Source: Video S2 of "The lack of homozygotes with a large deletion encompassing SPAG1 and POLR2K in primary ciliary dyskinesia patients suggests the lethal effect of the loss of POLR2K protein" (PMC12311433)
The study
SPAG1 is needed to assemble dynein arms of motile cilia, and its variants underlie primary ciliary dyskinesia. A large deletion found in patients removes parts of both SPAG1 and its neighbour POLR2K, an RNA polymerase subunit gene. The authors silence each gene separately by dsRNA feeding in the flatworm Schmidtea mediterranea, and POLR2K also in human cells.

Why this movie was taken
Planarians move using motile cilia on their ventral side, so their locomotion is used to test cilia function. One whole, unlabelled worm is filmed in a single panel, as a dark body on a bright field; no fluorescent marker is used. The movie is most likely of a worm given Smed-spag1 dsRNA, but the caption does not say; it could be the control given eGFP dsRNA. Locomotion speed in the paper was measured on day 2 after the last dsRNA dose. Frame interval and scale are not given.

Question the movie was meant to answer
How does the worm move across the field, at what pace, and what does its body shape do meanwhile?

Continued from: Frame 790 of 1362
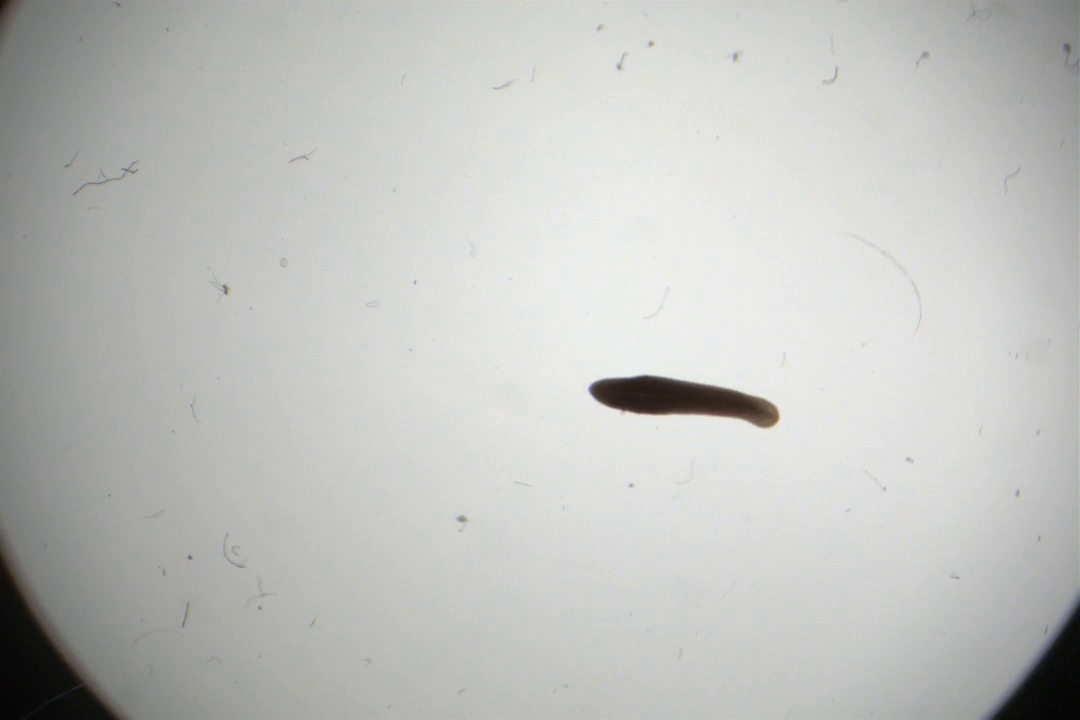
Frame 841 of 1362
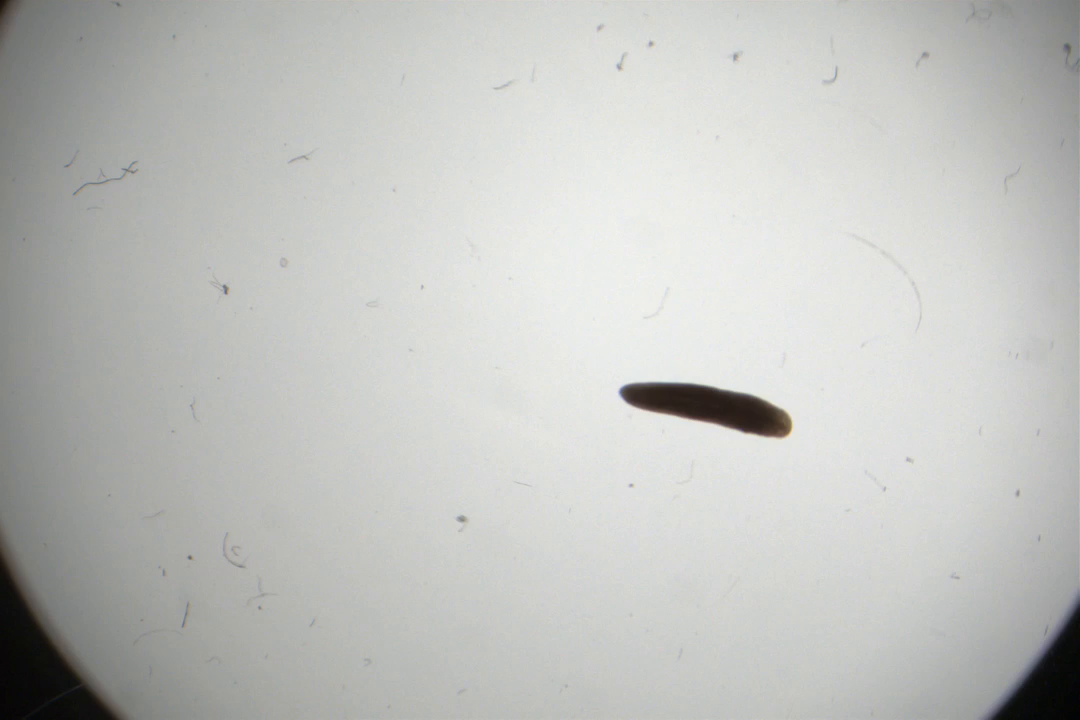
The worm completes its ninth inching cycle, this time setting its head before the pull begins. For about 17 frames both ends are nearly still and body length is constant while the narrow head widens into a blunt front. It is probably flattened against the substrate by local dorsoventral muscle. As the head becomes notched, the rear starts to slide, moving fastest while the notch is deep, and the body shortens by about 10%. Longitudinal muscle is presumably pulling against that front grip. The rear then slows as the head narrows for the next reach.

The broad rear slims during the pull and thickness reappears just behind the narrowing head, where another head-to-tail wave would start, supporting that reading.

Because this interval is mostly a pull, the rear gains about 0.16 of a body length in 51 frames and the head only half as much. Averaged over the whole body the pace has not dropped, so progress is shared between reach and pull. The near-standstill suggests little net ciliary thrust, although adhesion could oppose beating cilia and the dsRNA remains unknown.

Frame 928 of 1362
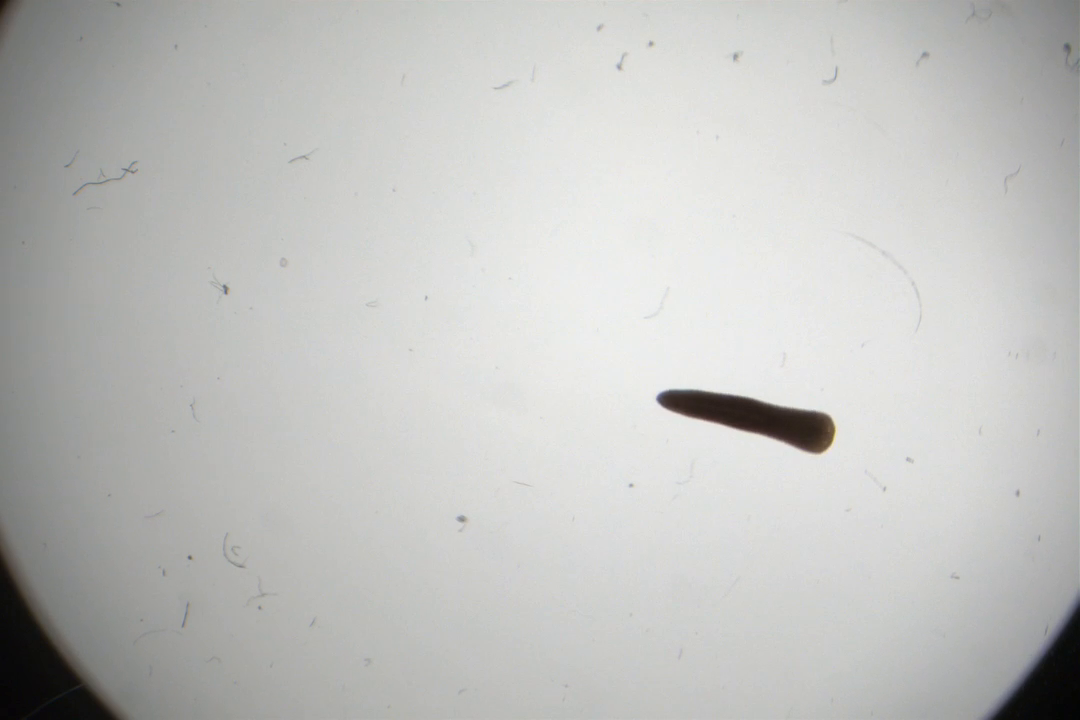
The worm completes the reach and most of the pull of a tenth inching cycle, showing its head anchor forming in two steps. As the head reaches forward, making the body about 13% longer, the rear creeps ever more slowly until it stops. The tip then widens while still pale, so it is probably thin and flattened against the substrate by dorsoventral muscle. Only as the head squares off and stalls does the rear start to move, fastest as the notch forms, shortening the body by about 9%. The flared head darkens meanwhile, suggesting that longitudinal contraction pushes tissue forward into it.

The thick region again travels from behind the head to the rear third before that end slims and slides, supporting the head-to-tail wave.

Net advance is nearly a quarter of a body length in 87 frames, an unchanged pace. Rear creep leaves room for residual ciliary thrust, and the dsRNA remains unknown.

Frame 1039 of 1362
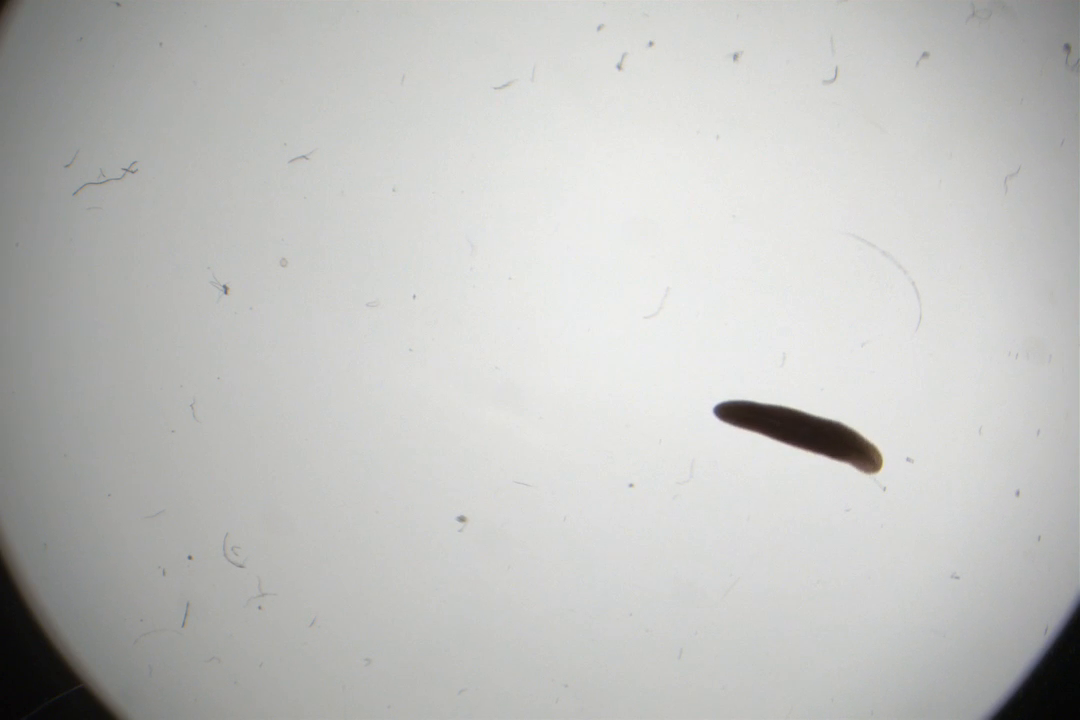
The worm finishes the tenth pull, completes an eleventh inching cycle and starts a twelfth reach, but its rear is never anchored for long. As the head narrows, both ends first move nearly equally. The head then pulls ahead while the rear falls briefly to about a quarter of its peak speed, making the body about 8% longer. The rear is slowest when its own third is thickest, which fits a bulging region dragging or gripping. The head then stalls for about 30 frames as the rear speeds up and the body shortens by about 10%.

The head tip spreads while still pale, then becomes shallowly notched, and darkens into a rounded bulge as the rear arrives, supporting the two-step anchor. The head now reaches out thin and bent to one flank, probably through asymmetric longitudinal contraction.

Net advance is just over a quarter of a body length in 111 frames, so the pace is unchanged. The rear's continuous movement could mean slipping grip, overlapping muscle phases or residual ciliary thrust; the dsRNA remains unknown.

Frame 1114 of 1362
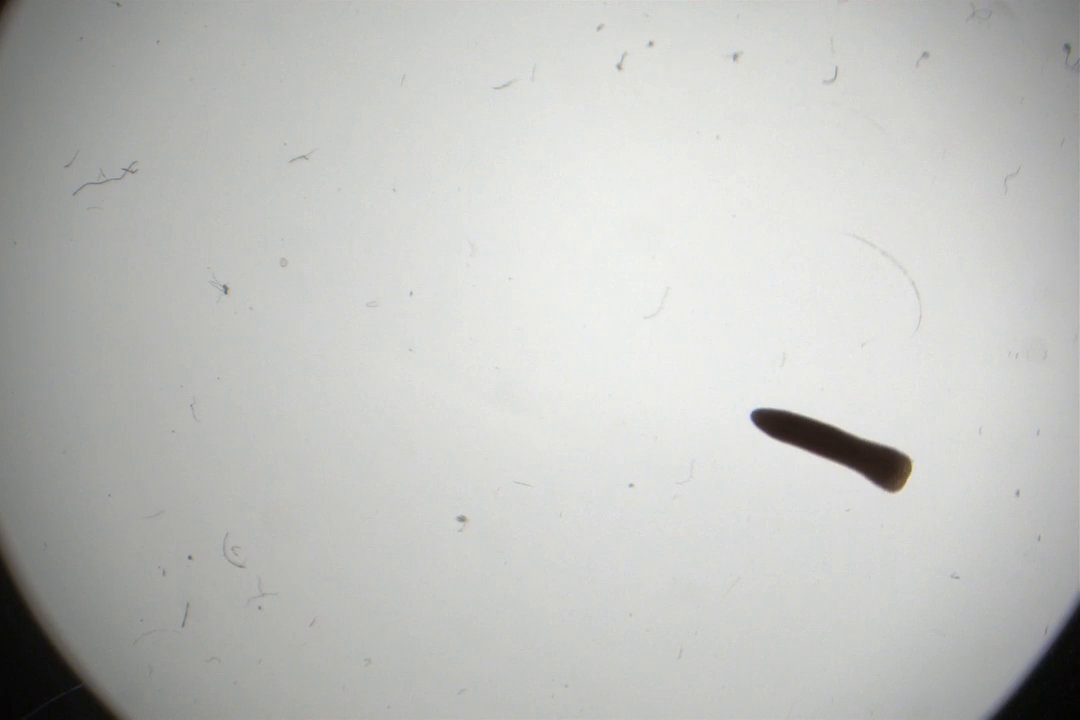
The worm finishes the twelfth reach and most of its pull, with its rear again creeping rather than holding. For about 50 frames the rear moves at roughly a third of its later speed, while the head thins and pushes ahead and the body lengthens by about 8%. The head then nearly stalls, and its still-pale tip widens before the rear speeds up. As the head flares and fills with denser tissue, the rear slides in quickly and the body shortens by about 12%, again supporting the two-step anchor.

The thick region moves from behind the head to the rear third, and the rear speeds up only as that bulge fades. This suggests the bulge adds grip or drag, and that its loss, probably with longitudinal contraction, frees the rear. The head's sideways bend straightens during the reach, and the trunk axis follows by about 4°.

Net advance is about a fifth of a body length in 75 frames, an unchanged pace. This fits weak ciliary thrust, but the creep could include residual beating and the dsRNA remains unknown.

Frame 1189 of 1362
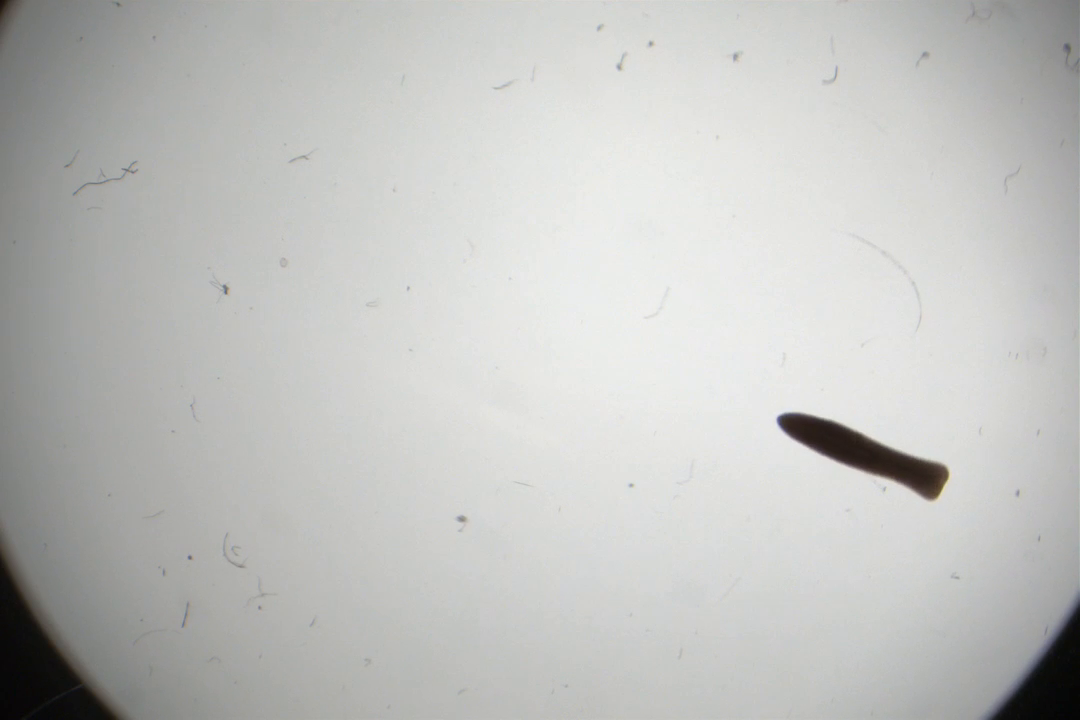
The worm makes its thirteenth reach and sets its head for the next pull, with a well-formed thick region passing backward along the body. The head thins to a pale tip, leaving the body about 8% longer, and the rear keeps creeping until near full stretch. The bulge runs from behind the head to the rear half. It moves back by about 0.3 body lengths over the substrate while the worm advances, and nearly stops there only once it reaches the rear part. It is therefore not a fixed foothold, although tissue could grip in turn as the bulge passes through it. In published descriptions of planarian peristalsis the bulge seems to stay still on the substrate (PMC9362985), so grip here may be less complete. Circular squeezing ahead of the bulge probably extends the head, and residual ciliary thrust may help move the rear.

The rear then slows almost to a stop as the head stalls and spreads while pale. The head notches and begins to darken just as the rear starts to move, so the filling need not wait for the pull.

The head begins this flare about 95 frames after the last one, and net advance is nearly a fifth of a body length. The rhythm and pace still fit weak ciliary thrust, with the dsRNA unknown.

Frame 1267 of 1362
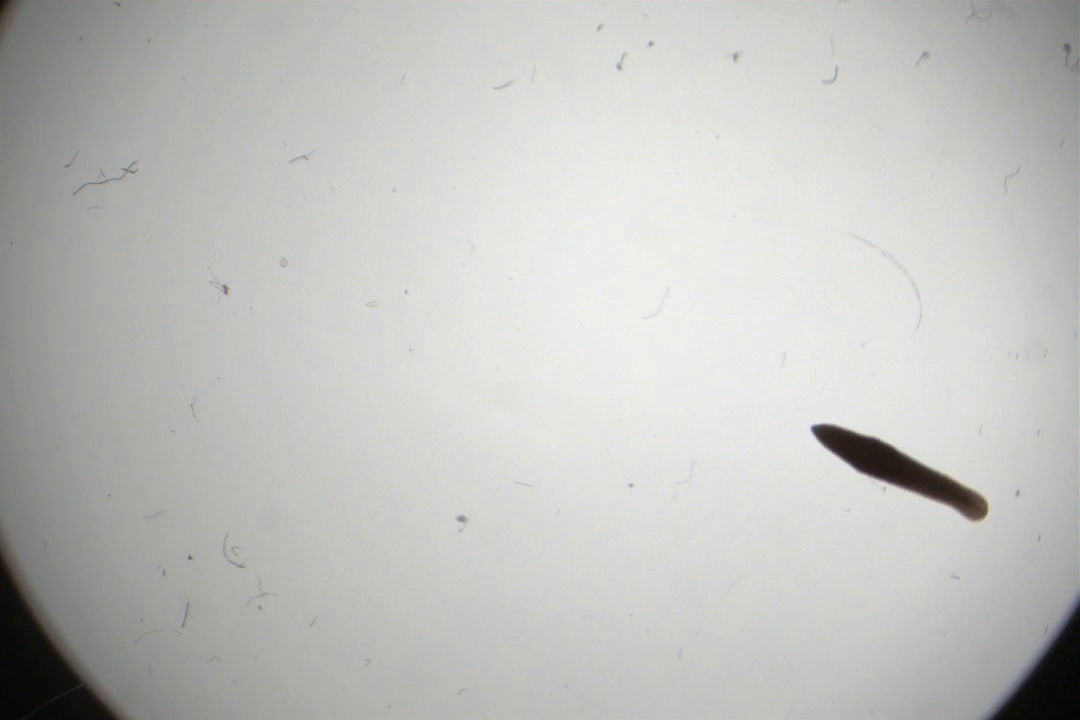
The worm completes its thirteenth pull and makes most of its fourteenth reach, with its rear nearly held for much of the stretch. The notched head first stands still while the rear slides up, so longitudinal muscle shortens the body by about 7%. The head then rounds off, thins to a pale tip and advances steadily, while the rear slows to a creep at under half the head's speed. The body ends about 17% longer than at its shortest, probably through circular squeezing.

The thick region begins just behind the head and ends in the rear half, as in earlier head-to-tail waves, and again drifts backward over the substrate by about 0.3 body lengths before slowing near the rear. The rear tip also tapers while barely moving, which weakens the earlier link between a pointed rear and release; the bulge ahead of it may supply the grip.

Net advance is about a fifth of a body length in 78 frames. The unchanged pace still fits weak ciliary thrust, though adhesion could mask beating and the dsRNA remains unknown.

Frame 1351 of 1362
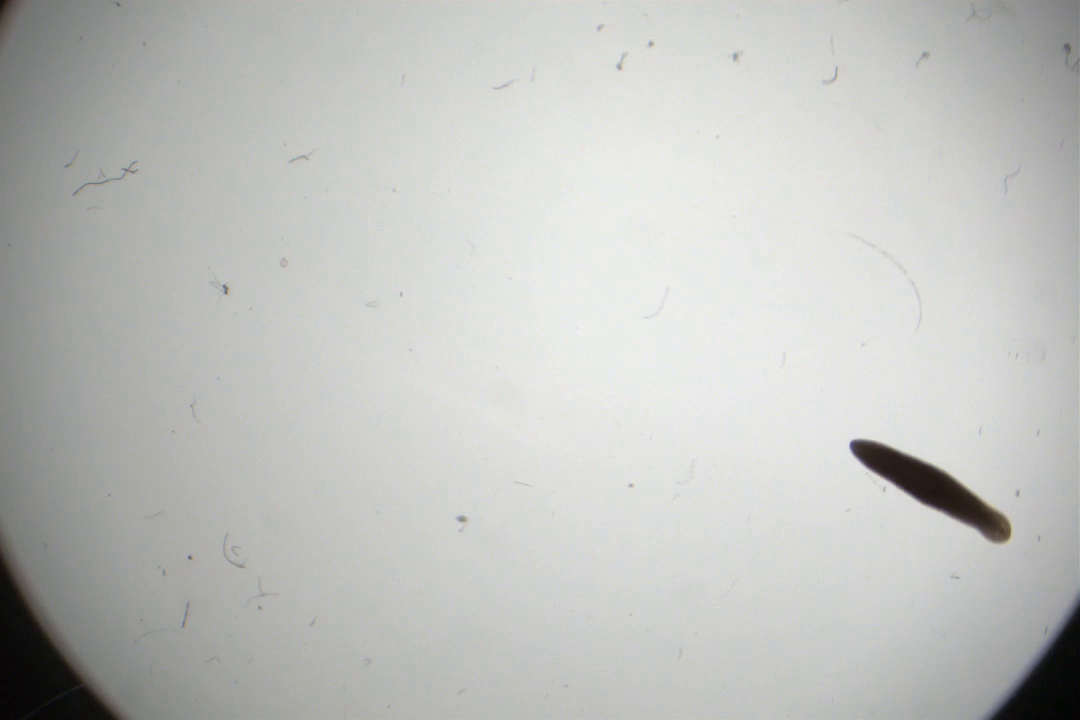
The worm makes its fourteenth pull and most of its fifteenth reach, so it inches to the end of the record without settling into a steady glide. The head barely moves for about 40 frames while its tip spreads, notches and darkens. The rear meanwhile slides up, fastest as the bulge in the rear half fades, and longitudinal muscle shortens the body by about 10%. This again fits a bulge that adds grip and a rear freed by its loss. The head then thins to a pale tip, bends briefly to one flank and pushes ahead while the rear creeps at under half its speed. A new thickening appears just behind the head and moves toward mid-body, renewing the head-to-tail wave.

Net advance is about a fifth of a body length in 84 frames. Such consistent dependence on muscle fits weak dynein-driven ciliary thrust, as expected after Smed-spag1 silencing. Identifying the cause would still require the worm's treatment, a matched eGFP dsRNA control and direct imaging of ciliary beating.

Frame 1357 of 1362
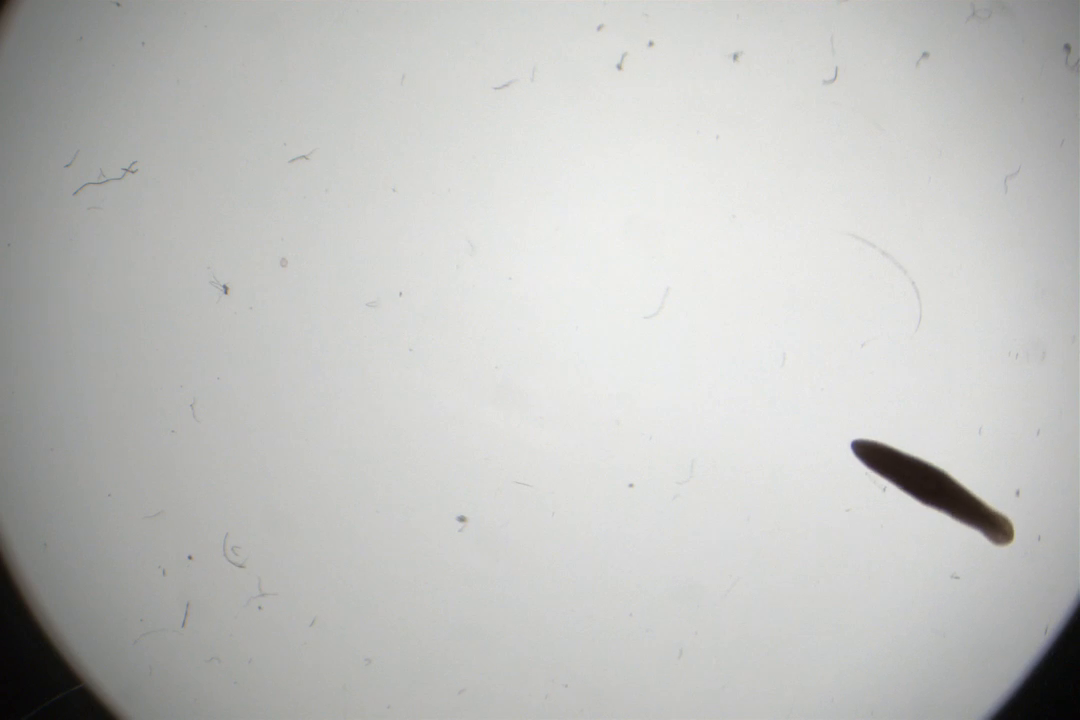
The worm changes little in these six frames, and is still near full stretch late in its fifteenth reach. The pale head creeps ahead by only about 1–2% of a body length while the rear barely shifts, and the trunk stays thickest around mid-body. The head tip is a pale knob wider than the slim neck behind it, a shape it already had earlier in this reach. It has not widened further, notched or filled with denser tissue, so the front anchor is not visibly forming yet. The pull itself has not started.

An almost motionless rear during the stretch again suggests little net ciliary thrust there, although adhesion could hold back beating cilia. So short an interval adds no new evidence about pace or dsRNA treatment. The case for weak ciliary propulsion rests on the repeated inching cycles across the record.

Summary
Planarians normally glide on ventral motile cilia, whose beating is powered by dynein arms assembled with SPAG1's help, while body-wall muscle mostly steers. This worm instead inched throughout, with muscle driving much of its advance. It completed about fourteen cycles and was late in a fifteenth reach at frame 1357, averaging about 91 frames per cycle (roughly 70–110).

In each cycle the head thinned and reached ahead while the rear slowed, stopped or even slipped back. The head then spread, notched and stalled, and the rear slid up. Each reach lengthened the body by about 8–25% over its shortest length, presumably through alternating circular and longitudinal contraction. A thick region passed from the flared head to the rear in almost every cycle from the second onward, least clearly while the body was bent (frames 319–481).

The worm turned in two stages: about 25° from roughly frame 290 to 500, then about 10° back, then about 25° again, gradually, from 790 to the end. It finished about 45° from its first heading, and its rhythm continued throughout. Net travel was about 3.4 body lengths in 1,356 frames, without a switch to steady gliding.

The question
The worm crosses the field along a gently curved path, at about one body length per 400 frames, or 0.23 body lengths per cycle. It alternately lengthens and shortens, with a narrow, rounded head during reaches (frames 790, 1357) and a broad, blunt one during pulls (frames 814, 1114). Its shape is never constant for long.

The two companion movies of the paper show what gliding looks like: both ends move together, and length varies by only about 2–3% around its slow trend, against about 15% here. Those worms cover about 7–8 body lengths per 1,000 frames, against 2.5 here. That is about three times faster if the frame intervals match, which is not stated.

The movie answers how the worm moves and changes shape clearly, but pace only partly, because scale and frame interval are missing. It does not show why the worm inches. The gait resembles peristalsis, which follows disrupted ciliary beating, more than the escape gait scrunching. Length swings average 12% of the longest length, against about 23% for peristalsis and 44% for scrunching in this species (PMC6894859). However, it spends about 61% of each cycle lengthening, which is nearer the published value for scrunching (57–62%) than for peristalsis (50%). Weak ciliary thrust, as expected after Smed-spag1 silencing, is therefore the better reading, but beating is unresolved and the treatment of each worm is unstated.

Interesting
First, the thick region travels head to tail and also drifts backward over the substrate by about 0.3 body lengths, slowing near the rear (frames 724–790, 1114–1189, 1189–1267). In published planarian peristalsis the bulge seems to stay still on the substrate (PMC9362985), so grip may be incomplete here. I am confident of the wave and drift, less of the grip. Traction-force imaging would test it.

Second, the head often spreads while pale, then notches and darkens (481–547, 841–928, 928–1039). It may flatten by dorsoventral contraction before tissue fills it, forming the front anchor. I am moderately confident of the sequence, though the two steps are only a few frames apart, and adhesion is a guess. Side-view or interference-reflection imaging, and silencing adhesive-gland genes, could test it.

Third, the rear's hold changes between cycles. It stood still or slipped back by 1–3% of a body length in the first reach and in the three around the main turn (about 286–511), but crept forward by about 0.1–0.15 in most others. Bending might improve rear grip, or residual cilia and slipping adhesion might cause the creep. Confidence in the mechanism is low. High-speed ciliary imaging with surface-friction changes could separate these causes.

